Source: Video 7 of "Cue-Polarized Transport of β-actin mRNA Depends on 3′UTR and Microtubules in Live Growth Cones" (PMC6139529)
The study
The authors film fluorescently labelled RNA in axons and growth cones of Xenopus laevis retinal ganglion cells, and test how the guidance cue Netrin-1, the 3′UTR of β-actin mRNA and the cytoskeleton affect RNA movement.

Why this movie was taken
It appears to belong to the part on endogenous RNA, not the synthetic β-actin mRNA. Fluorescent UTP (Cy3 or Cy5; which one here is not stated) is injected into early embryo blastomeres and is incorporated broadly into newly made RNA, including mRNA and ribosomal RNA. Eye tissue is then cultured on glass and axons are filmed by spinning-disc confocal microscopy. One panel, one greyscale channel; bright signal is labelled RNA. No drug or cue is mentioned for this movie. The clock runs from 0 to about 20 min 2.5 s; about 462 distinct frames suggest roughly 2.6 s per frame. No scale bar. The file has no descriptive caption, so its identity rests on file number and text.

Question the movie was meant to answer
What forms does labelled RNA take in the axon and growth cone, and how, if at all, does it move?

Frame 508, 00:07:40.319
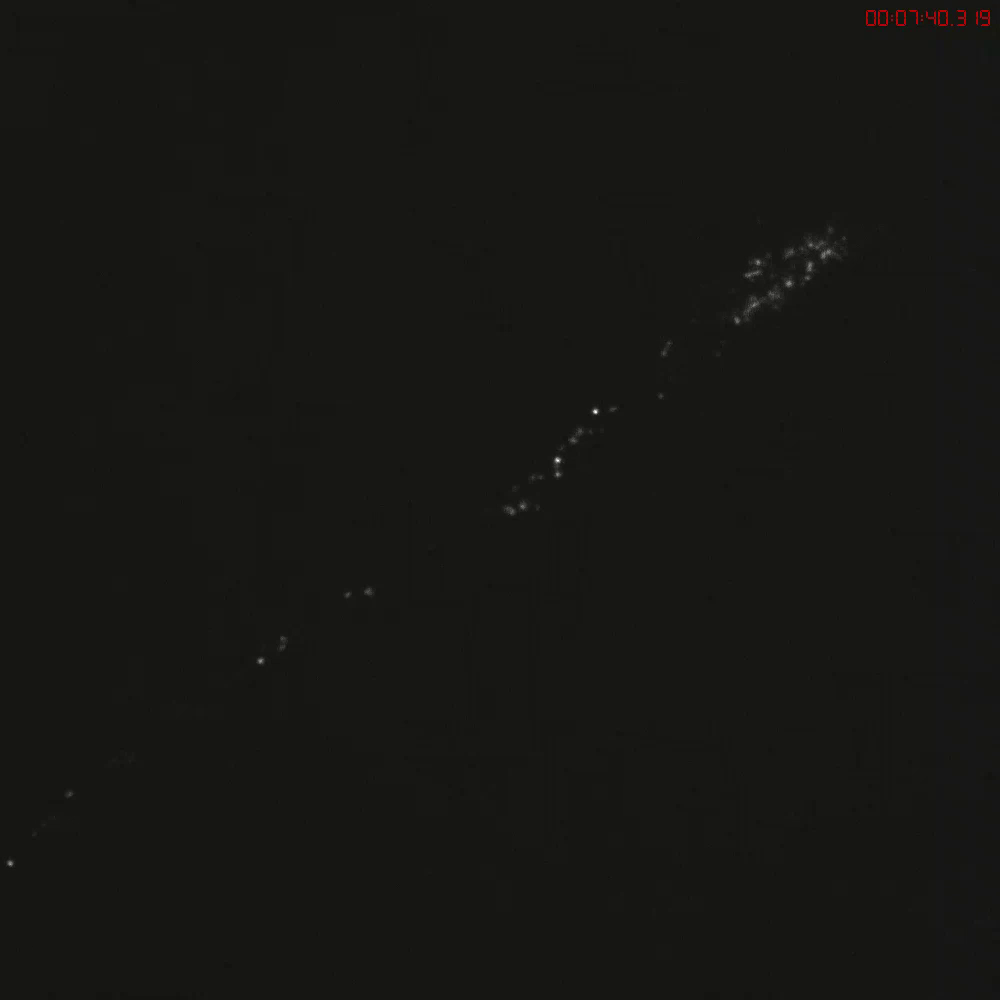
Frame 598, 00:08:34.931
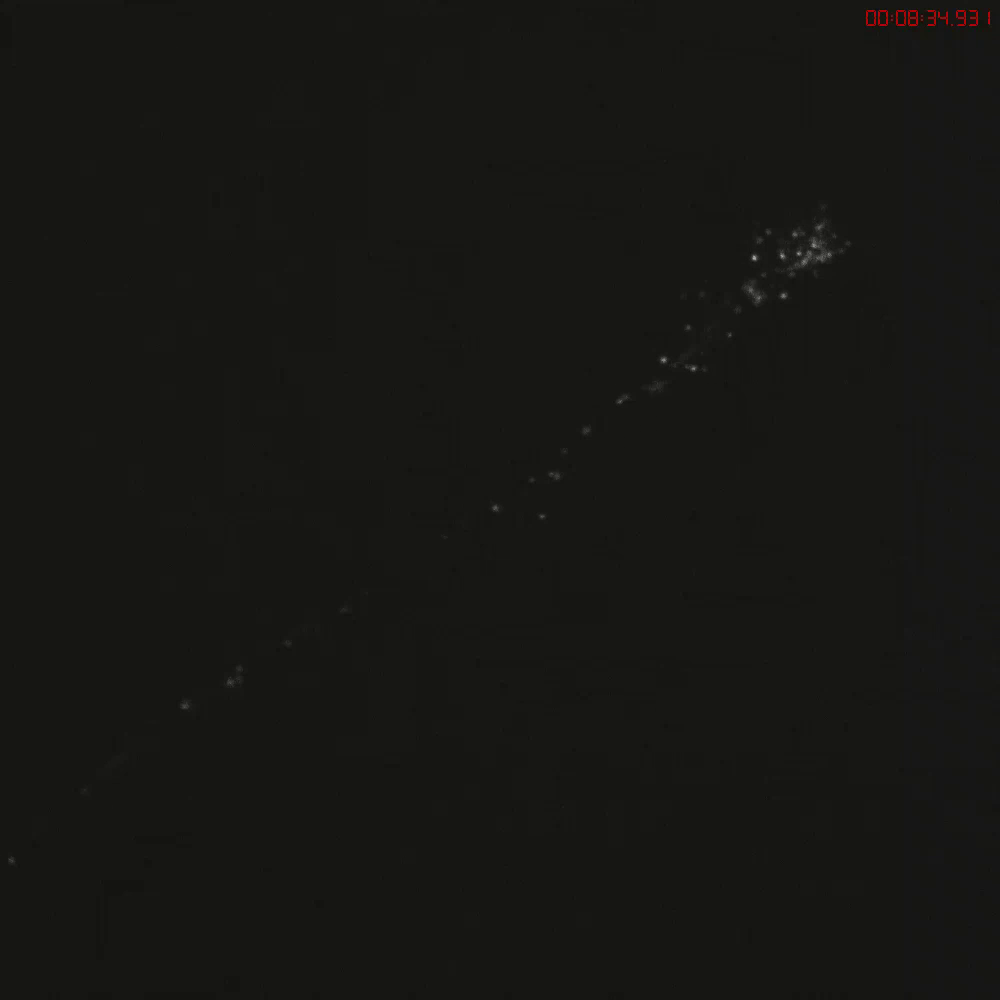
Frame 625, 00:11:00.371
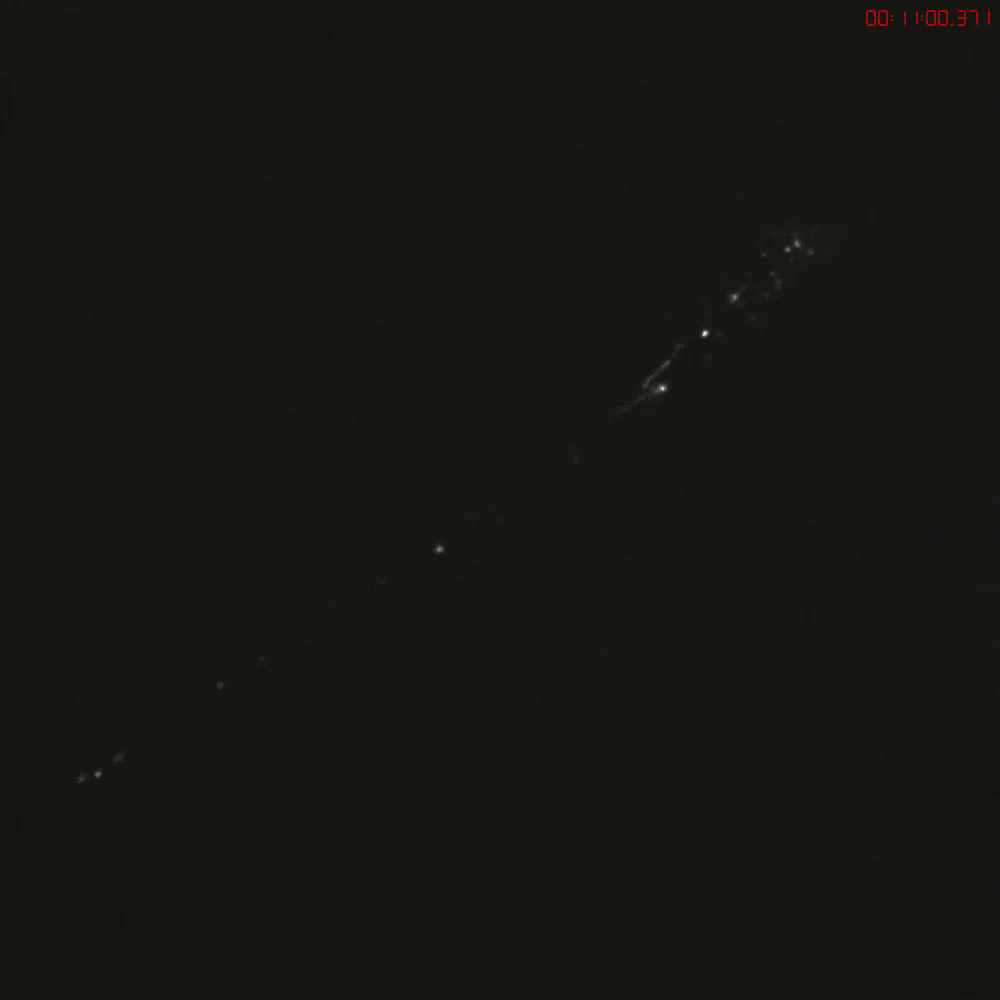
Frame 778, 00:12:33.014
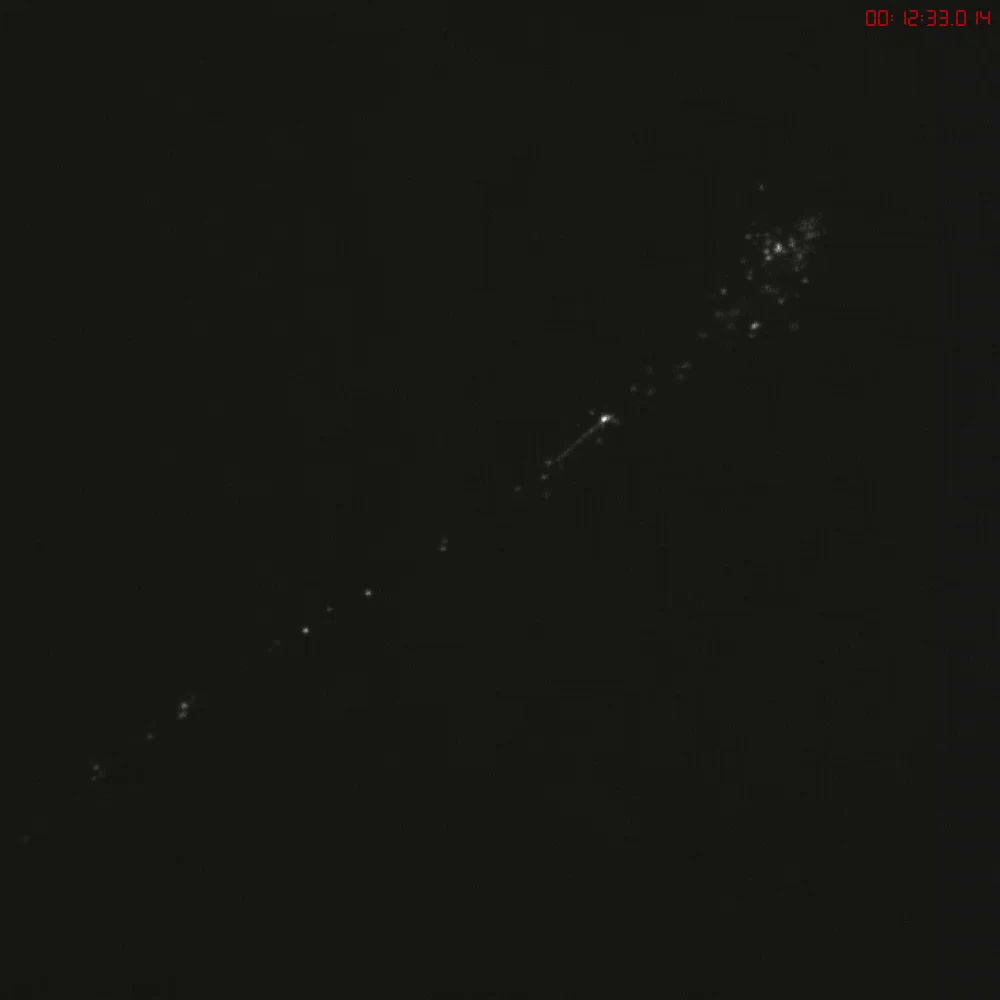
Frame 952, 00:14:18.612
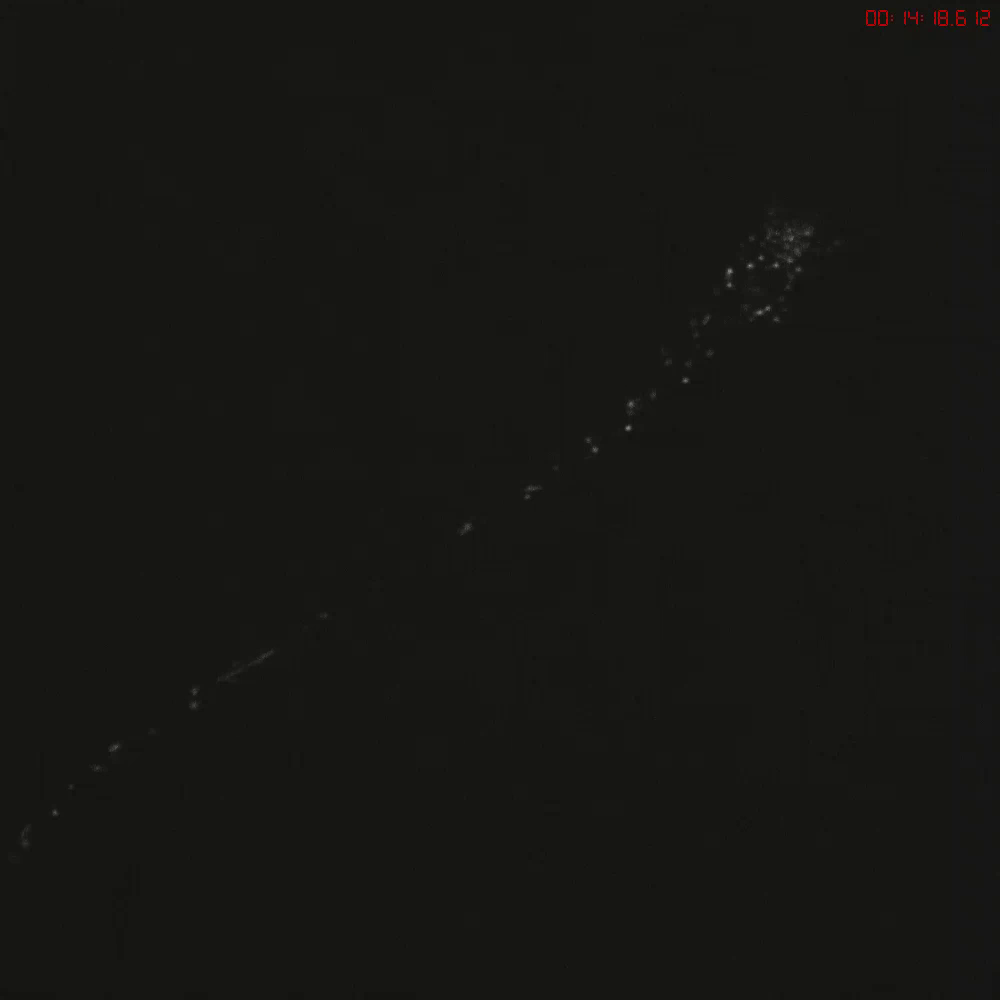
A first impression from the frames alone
A knot-tipped thread appears to lengthen as it retreats, then parts from its knot. Seen: at about 11 min 31 s the knot carries only a short tail. At 11 min 55 s, 12 min 18 s, 12 min 33 s and 12 min 42 s the straight thread on its soma side is roughly two to two and a half times as long, while knot and thread both back up. From about 12 min 57 s the knot goes the other way and the thread continues somaward. The notes stress constant length and do not mention this. Inference: dynein at the somaward end may be drawing a membrane tubule out of a partly anchored body until it releases or divides, so RNA would be partitioned between an exported and a retained part. Known: motors can extrude tubules from endosomes, ER and mitochondria. Caveat: the thread already looked long at 11 min 5 s, so it may only have tilted out of focus at 11 min 31 s.

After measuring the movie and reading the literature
RNA thread slides past a bright granule
In one axon, a thread of labelled RNA that seemed to be drawn out of a bright knot was already there and mostly slid from one side of the knot to the other, then travelled with it and parted from it; a modest later lengthening is unexplained.

What could not be tested comes first: there is no z-stack or membrane marker, so neither tubule extrusion nor attachment can be shown. The evidence is one thread meeting one granule in one axon.

The first reader saw a short tail on a bright knot become long and inferred that a motor was drawing a tubule from it. The thread was there earlier: frames 604-616 show it bare, 55-74 px long. Focus fades at 643-658, so its identity across that gap is inferred. From 661 it slides to the growth-cone side of the knot, leaving a stub at 664-673, then back to the soma side by 685-691. Reach on the soma/cone sides is 36/20 px at 661, 16/52 at 667, 39/16 at 679 and 54/19 at 688. The knot stays within about 2 px. Arm signals trade off at -0.86 over 11 frames, though a one-frame shift gives -0.77, and their sum dips midway. A second thread passes another static granule, by eye; the measured control on its first granule showed departure but no exchange.

The later phase is less tidy. At 736-811 knot and thread move somaward together over about 100 px, and the traced length rises from 54 to about 76 px (rank correlation with frame 0.80). Signal per pixel does not fall (rho 0.004), which speaks against stretching, and the knot dims by about a quarter, as partition would predict. Against extrusion, at 766-769 the thread protrudes beyond the knot, crowding granules inflate the last values, and the bare thread afterwards is 66-68 px, inside its earlier range. Hidden thread at 736-748 would give only about 60 px, so some gain is unexplained. The parting is plain: the gap grows from 1 to 79 px between 814 and 835.

None of four other movies, sampled by eye, shows a thread drawn out and released. The source paper names these threads RNA worms and reports two-way motion, bending, passing of mitochondria and in vivo fission. Figs 1, 7, 8 and S3-S5 do not show this encounter.

Verdict: parting seen; the founding lengthening is a change of side; a modest later gain is seen but unexplained; the tubule-pulling reading is not supported. What is left beyond the paper is one instance of a worm sliding past, travelling with and leaving a granule. Interest is low.

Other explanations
1. Tubule pulled from an anchored body, then fission (first reader). For: length gain at 736-811, knot dimming, later parting. Against: the founding 'growth' is a change of side; thread predates it; the knot is moving, not anchored, through most of the gain; neighbouring granules add length and signal at 796-811. About 10%.
2. Elastic stretch and recoil of a tethered thread. For: 76 px falls to 66-68 after parting; tip advances 141 to 156 while the knot pauses at s = 83 (787-796). Against: density does not fall as length rises (rho 0.004). About 8%.
3. Tracing error, refocus and crowding make the 736-811 gain. For: hand ends, granules touching the thread, focus returning at 736. Against: monotonic trend over 21 frames. About 25%, compatible with sliding.
4. Two threads exchange at the knot. Two are present near it at 619-631. Against: stepwise exchange in successive frames. About 10%.
5. Focus or tilt explains the short tail at 664-676. Image is sharp there and the rest is visible. About 3%.

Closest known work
PMC6139529 (opened; source, nearest): same worms and movie; reports motility, bending, passing mitochondria, in vivo condensation and fission. Left over: one worm-granule encounter with sliding, joint travel and separation. PMC6333918 (opened, passages): Cy3-UTP RNA granules on Rab7a endosomes in the same axons, brighter granules slower; worms absent from passages read. PMC6890474 (listing only): RNA granules hitchhike on lysosomes. PMC5412567 (listing only): endosomal tubule fission at ER contacts.

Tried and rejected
Could not be run: z-stack, membrane marker, fission-protein test (single channel, single plane). Half-max lengths truncated at 703-709 and 811 and inflated beside granules. Arm-signal test after 697 contaminated. Contiguous >6-level length inflated at 796-811. Raw thread signal contaminated by dots (e.g. 15533 at 766-772), so median density was used. Control granule did not reproduce the two-sided exchange, because its thread was already mostly on the soma side. Knot tracker jumped to a passing granule at 739; knot peak rose 56 to 206 at 745-754, unexplained. Searches listed no closer worm-granule report.

